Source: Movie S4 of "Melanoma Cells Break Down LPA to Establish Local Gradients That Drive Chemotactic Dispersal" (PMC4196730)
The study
The authors film cultured human melanoma cells in a direct-viewing (Insall) chamber, in which two wells are joined by a bridge that allows diffusion but not flow, and ask which signals affect the cells' movement. One candidate is lysophosphatidic acid (LPA), a lipid found in serum.

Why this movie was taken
It compares two experiments side by side, without (left panel) and with (right panel) 10 µM Ki16425, an antagonist of LPA receptors 1 and 3. In both, the two wells hold the same medium with 10% fetal bovine serum, so no gradient is applied from outside. Cells were introduced only into the left well at time zero; in each panel that well is at the left edge and the viewing bridge lies to its right. Phase contrast time-lapse, no fluorescent marker. The caption does not name the melanoma line. The printed clock runs from 0.0 to 45.0 hr over 91 frames (about 0.5 h per frame if evenly spaced). Scale bar 100 µm.

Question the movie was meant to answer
Does blocking these LPA receptors change where and how the cells move over time, or not?

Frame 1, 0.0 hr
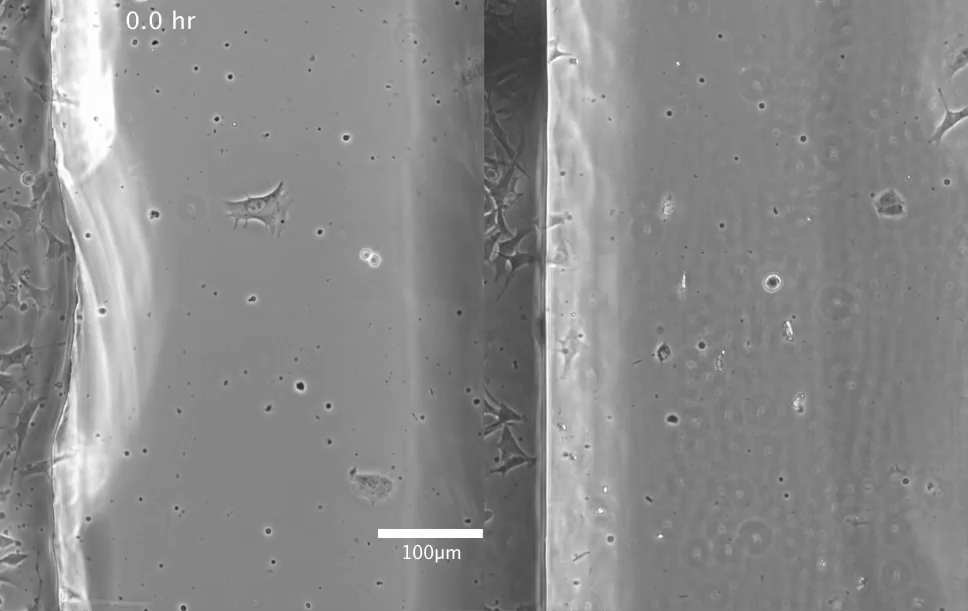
Melanoma cells crawl by pushing out actin-rich protrusions, gripping the substrate and retracting their rear, and serum signals can set both the speed and direction of that cycle. One such signal is LPA. Receptors LPA1 and LPA3 pass it through G proteins to the Rho-family and calcium pathways that control the cytoskeleton, and in other work cells also destroy LPA with surface lipid phosphatases. Both wells start with the same serum, so any directional bias would have to come from the cells, perhaps because a dense population depletes or secretes a factor, or from crowding and random spreading into free space. Ki16425 tests whether LPA1/3 signalling is needed.

At the start, the cells are concentrated in the source well of both panels, where they are attached and spread into angular, branched shapes, so adhesion has evidently already occurred. A few cells in the treated panel reach out at the well's edge. The bridge is almost empty: the untreated side holds two spread cells and a pair of round, refractile ones, poorly attached or possibly just divided, and the treated side a few scattered cells. These probably strayed there during loading. One frame cannot show direction, and the antagonist has not visibly prevented spreading.

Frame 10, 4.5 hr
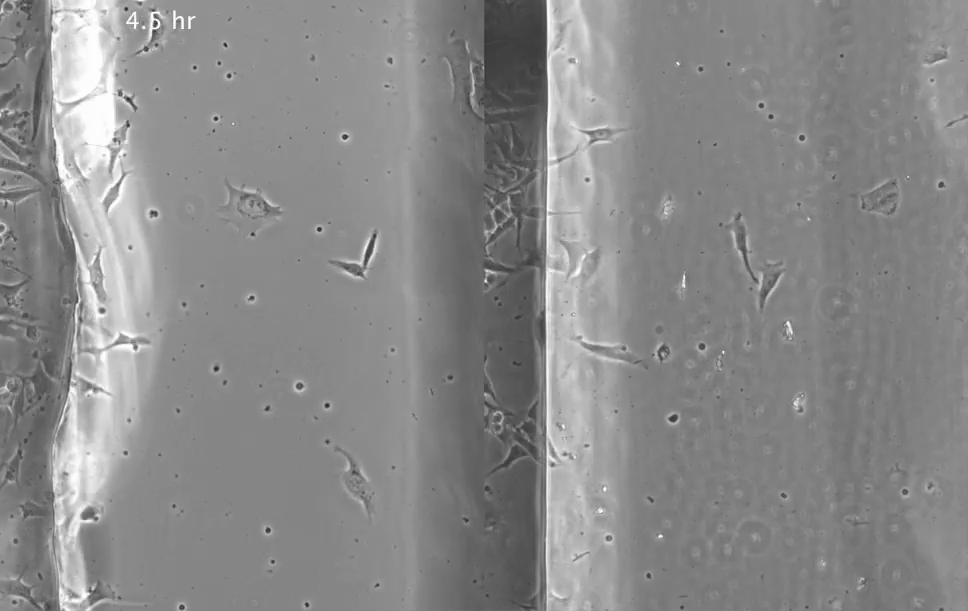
Melanoma cells have begun leaving the crowded source well in both panels, so early exit does not require LPA1/3 signalling. Without the antagonist, the first cell crosses the well's edge by about 1.5 hr and several more follow from 3 hr, some stretched outward with leading processes. With Ki16425, cells at the edge also advance: one that began as a branched cell there is now a long spindle pointing across the bridge. Both panels therefore retain protrusion, adhesion and rear retraction.

Cells already isolated on the bridge reshape but gain little ground; the lower untreated one narrows from a broad sheet into a spindle. This contrast could reflect a self-made gradient near the dense population, but crowding and spreading into free space would look the same this early. Very flat cells also sit on the far slope of the untreated bridge from the first frames, far too early to have crawled from the source well, so they probably settled there during loading.

The untreated round pair flattened within an hour into two joined spindles, favouring recent division over poor attachment. A round treated cell becomes two joined bodies by 0.5 hr and both are spread by about 2.5 hr, so mitosis also proceeds under the block.

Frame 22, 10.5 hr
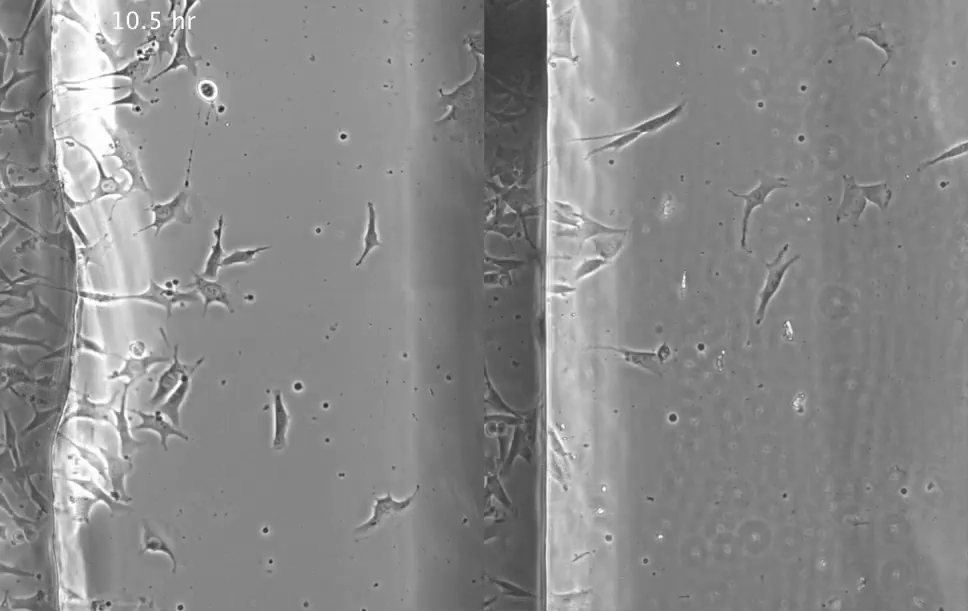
Untreated melanoma cells now leave the well as a loose front, whereas cells with LPA1/3 blocked emerge in smaller numbers and gain less ground. Without the antagonist, new cells keep crossing the edge, and one from the lower edge moves outward steadily for the whole interval to become an isolated leader. With Ki16425, an upper pair stretches outward and a small group sits just past the edge, but the spindle nearest them barely advances and mid-bridge cells mostly reshape. Protrusion therefore persists, while sustained outward progress appears weaker.

This fits cells breaking down LPA near the crowd and following the rising level ahead, though reduced motility or unequal starting density could also explain it. The untreated bridge cells show no shared outward bias: one of the earlier pair crawls back toward the well and meets the front. Any cue may thus be local to the crowd's edge.

The broad untreated cell rounds up by 10.5 hr, leaving a long retraction fibre, probably entering mitosis.

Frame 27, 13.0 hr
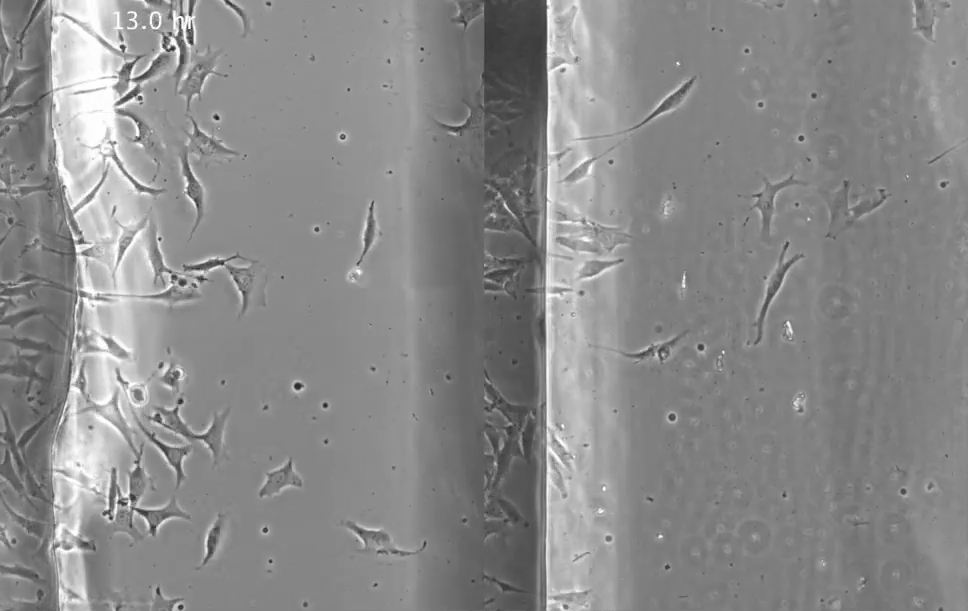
Melanoma cells without the antagonist keep filling the space beyond the well edge, while those with LPA1/3 blocked still crawl but barely extend their front. In the untreated panel the lower front pushes out toward the isolated leader, which has stopped gaining outward ground: it rounds its shape, fans a new lamella and slides about 50 µm along the front instead. The middle cluster, in contact with one another, mostly rearranges. An isolated cell just ahead of a crowd can thus lose its outward heading while still crawling, so any cue there is weak or easily overridden. With Ki16425 the upper pair separates: one cell edges outward trailing a long tail, the other shifts back toward the well, and the group at the edge hardly moves.

Another treated cell, far out on the bridge, travels about as far as the untreated leader and does so away from the well. The block therefore does not stop locomotion, which weakens general paralysis as an explanation, though one cell cannot separate a lost cue from weaker motility.

Division also adds to untreated numbers: the rounded cell becomes two by 11.0 hr, both spread by 12 hr, confirming mitosis. A small refractile body crosses the bridge too fast to match neighbouring crawlers; it is probably a loosely attached cell or fragment, not evidence of chemotaxis.

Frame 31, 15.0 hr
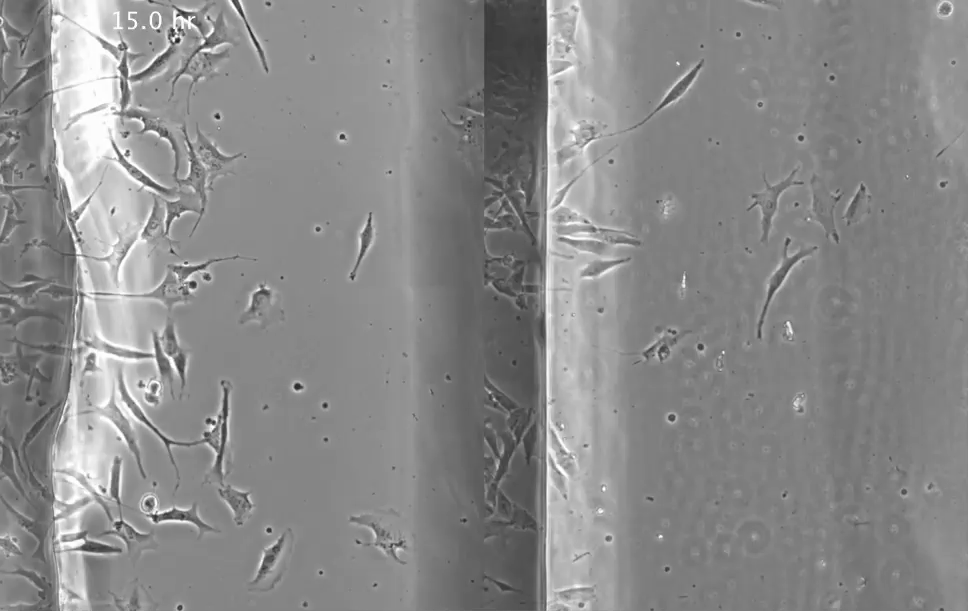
Without the antagonist, melanoma cells keep populating the space just beyond the well, but individuals do not all head outward. One isolated cell beyond the lower front moves steadily away from the well. The further-out cell near it sends a thin process outward, withdraws it, and by 15.0 hr has slid back toward the front. Near the edge, another cell stretches out to meet a pair, and a broad cell breaks contact with a neighbour whose long process stays extended. The two furthest-out cells barely move. The front's spread is therefore a population bias on top of exploratory crawling; any self-made gradient is probably weak or local, and crowding or contact effects remain possible.

With LPA1/3 blocked, cells still remodel: one on the bridge pulls in its long tail, and two touching cells separate. Another cell appears at the edge and the small group there creeps outward, but net advance stays slight. A far-out treated cell rounds up by 14.5 hr, probably entering mitosis, which would argue against general toxicity.

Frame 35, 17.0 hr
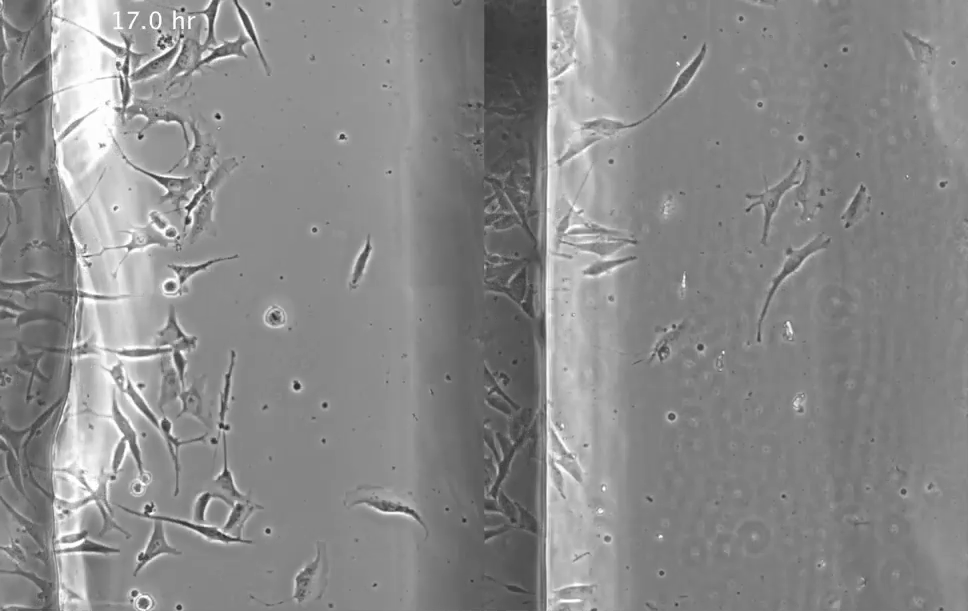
Untreated melanoma cells are dividing as they spread, so their growing number on the bridge partly reflects proliferation. The broad cell that had let go of its neighbour by 15.0 hr fans out a lamella, edges slightly outward, then rounds within half an hour by 17.0 hr. Two front cells also round, one snapping free of the long process that tied it to the well and the other becoming two-lobed. These are probably mitotic cells, which stiffen their actin cortex, loosen their adhesions and pause crawling. A refractile body lower in the front breaks into irregular lobes, which could be blebbing death instead.

Directed progress continues unevenly: the isolated cell beyond the lower front keeps moving outward, about 30 µm in these two hours, while the cell that slid back to the front is absorbed into it. A front cell stretches into a long spindle well past its start, and nearby cells mostly rearrange.

With LPA1/3 blocked, the far-out round cell becomes two by 16.0 hr, confirming mitosis. The cell behind the upper spindle lengthens along its tail, but the edge group stays put. Surviving, dividing cells with little outward gain fit loss of a cue or weaker motility.

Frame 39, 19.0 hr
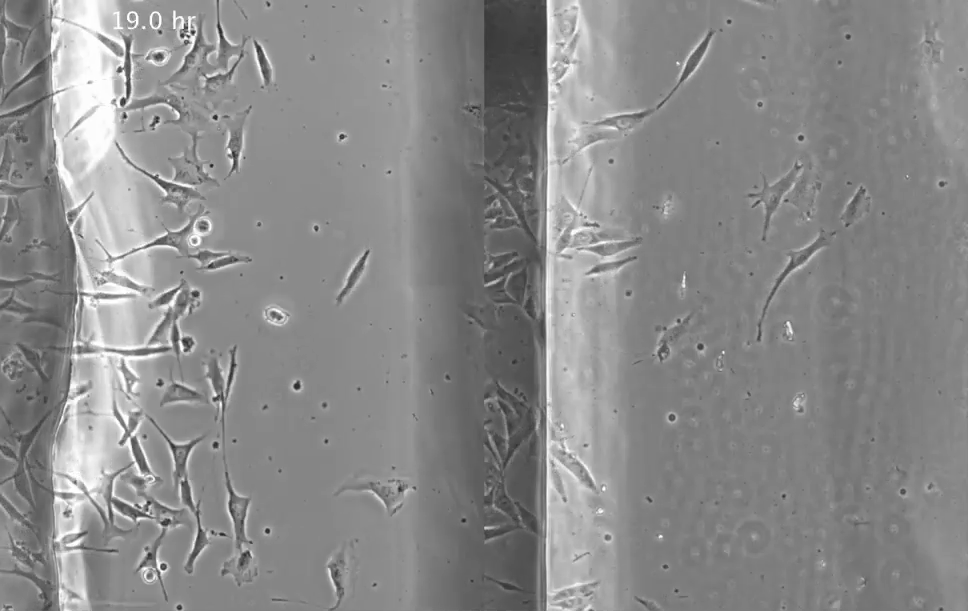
Untreated melanoma cells are completing divisions while the front loosens and spreads. The isolated round cell stays round until 17.5 hr and pinches into two lobed bodies at 18.0 hr, which then press back together into one compact oval by 19.0 hr. This fits cytokinesis followed by daughters that have yet to rebuild the adhesions needed to crawl, although the two cannot be told apart again in this interval. A rounded front cell becomes lobed, then partly reflattens, probably also after division.

Outward gain remains selective. The isolated cell beyond the lower front advances about another 30 µm behind a broad lamella, and one cell separates outward from the upper cluster, but the two cells farthest out on the bridge mainly reshape. The front cell that stretched into a long spindle by 17.0 hr now shortens back toward the well, so that extension was not lasting progress. Another front cell slides along the front, trailing a long process, so any cue still competes with exploration and contact.

With LPA1/3 blocked, the rear cell of the upper pair edges outward and a lower edge cell lengthens, while the other bridge cells largely hold position. Weak motility and a lost cue remain unresolved.

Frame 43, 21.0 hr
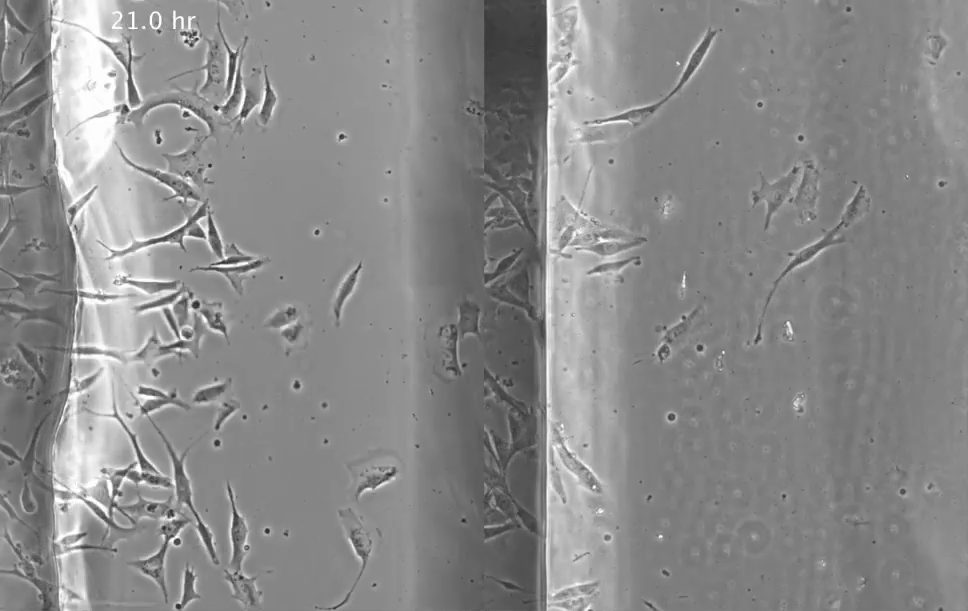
Untreated melanoma cells are rebuilding adhesions after division. Two rounded bodies at the front stay compact until 20.0 hr, then flatten into an angular cell and a spindle, probably sister cells. The isolated rounded body looks single at 19.5 hr, flattens by 20.0 hr and is clearly two spread cells by 20.5 hr, so its mitosis is complete.

Outward drive looks weak away from the crowd. The broad cell present on the lower bridge from the start, now the lower leader, mainly reshapes its lamella, and the isolated spindle slips slightly back toward the well. The isolated cell that has been advancing from the lower front still moves outward, more slowly, and now trails a long tail below the leader. Two broad cells enter from the far side of the bridge at 20.0 hr and move toward the source well. Flat cells have been on that far slope since the start, so these are more likely strays from loading or their offspring than returning migrants. Their direction fits a cue confined to the front, or random wandering beyond it.

With LPA1/3 blocked, the far spindle extends to touch a neighbour and the upper pair's rear cell reshapes, but the edge group gains almost nothing.

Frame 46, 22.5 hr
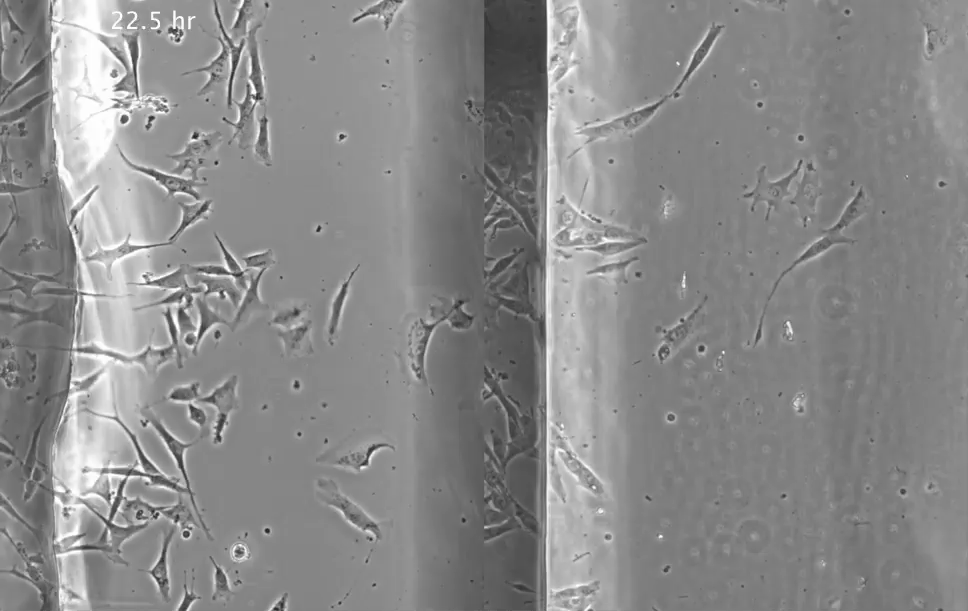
Beyond the front, untreated melanoma cells are still motile but have lost outward bias. The lower leader and the long-tailed cell below it both shift back toward the well, broad ends facing it and narrow rears trailing outward. The two broad cells from the far side keep coming, one curving as it stays joined to its neighbour. Any self-made LPA gradient is therefore probably too shallow here to override spontaneous repolarisation.

At the upper front, a long arched cell keeps its shape until 21.5 hr, shrivels into a beaded strand by 22.0 hr and then breaks into refractile blebs, probably apoptosis. The isolated daughters respread thin lamellae, restoring adhesion after division, while a lower-front cell rounds by 22.5 hr, perhaps entering mitosis.

With LPA1/3 blocked, cells reshape their edges but hardly move, even far from the well. Because untreated cells wander without outward bias, this contrast suggests reduced motility contributes, not only a lost cue, although few treated cells are available.

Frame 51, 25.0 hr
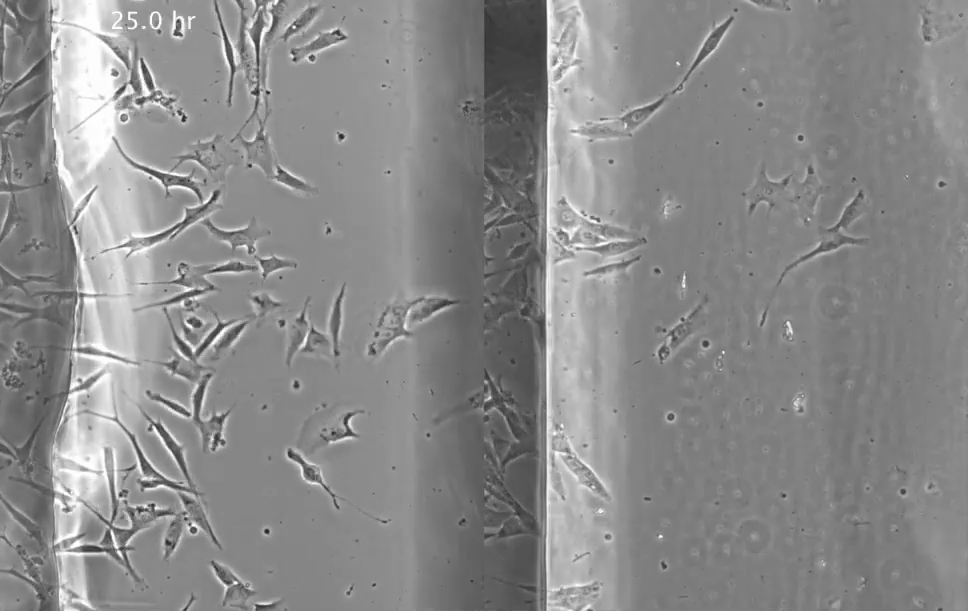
Untreated melanoma cells beyond the front remain motile, but most of them are now heading back toward the well. The lower leader drifts that way behind a broad lamella. The cell below it does the same, then narrows into a spindle with a long trailing tail. The two broad far-side cells keep approaching, and a cell near the upper edge moves steadily inward. One cell leaving the upper cluster still goes outward, so the bias is not uniform. Fresh LPA farther out would not by itself predict this return, so random persistent crawling or a local cue among the cells remains plausible.

A middle-front cell stretches out to touch the isolated daughters by 23.5 hr, then withdraws by 24.5 hr, possibly contact inhibition of locomotion. The rounded lower-front cell becomes two-lobed by 23.0 hr and its region holds flattened cells by 25.0 hr, supporting mitosis.

With LPA1/3 blocked, one cell draws in its tail slightly and another at the edge slims, but the bridge cells hardly move. This again points to reduced motility alongside any lost directionality.

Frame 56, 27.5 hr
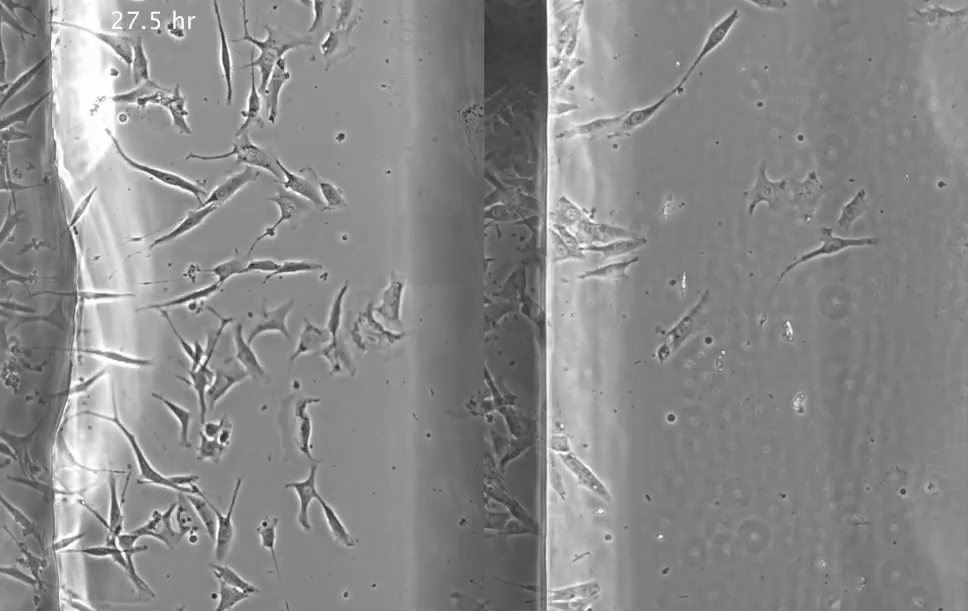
Untreated melanoma cells divide and resume spreading while the population near the front moves in mixed directions. The long-tailed cell beyond the front rounds abruptly by 25.5 hr, leaving its tail stuck to the substrate, then becomes irregular and two-lobed by 26.5 hr and forms two spread cells by 27.0 hr. This is mitosis, with adhesion rebuilt quickly afterward.

Around it, the lower leader still creeps toward the well behind its lamella, and the two far-side cells keep approaching until they bunch beside the isolated daughters. Meanwhile, cells in the upper and middle front push outward, one turning as it goes. Outward bias therefore persists mainly close to the crowd, which fits a local self-made gradient but also fits crowding.

With LPA1/3 blocked, a bridge cell withdraws its long tail, leaving a fragment behind, yet its front gains little. The lower cell of the upper pair extends back toward the well. Rear retraction thus still operates under the block, without sustained outward advance.

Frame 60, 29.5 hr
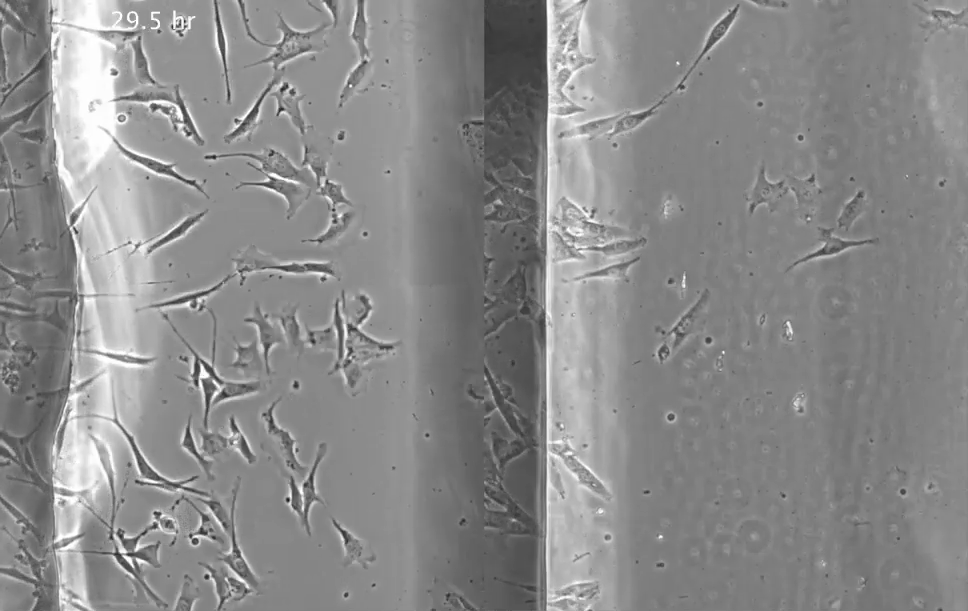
Untreated melanoma cells near the front resume a mostly outward advance, while those that have wandered ahead still move without a shared direction. Several upper-front cells crawl away from the well, one sliding into open space while its neighbours push out as a loose chain. Middle-front cells also shift outward, closing on the far-side cells, which bunch against the isolated daughters. The lower leader keeps slipping toward the well. This again places any outward bias near the crowd, as expected for a local self-made gradient, though contact repulsion could also drive it.

The recent sister cells part: one moves outward behind a broad lamella, while the other is met by a cell that pulls in its long tail by 29.5 hr. A compact, refractile group in the front mostly flattens, perhaps respreading after division, and leaves one refractile remnant. Closer to the well, a separate lower-front cell turns refractile beside a granular patch by 29.5 hr, probably starting to die.

With LPA1/3 blocked, one spindle shortens its tail slightly, but neither the edge group nor the bridge cells gain ground. Their near-stillness implies reduced motility as well as any lost cue.

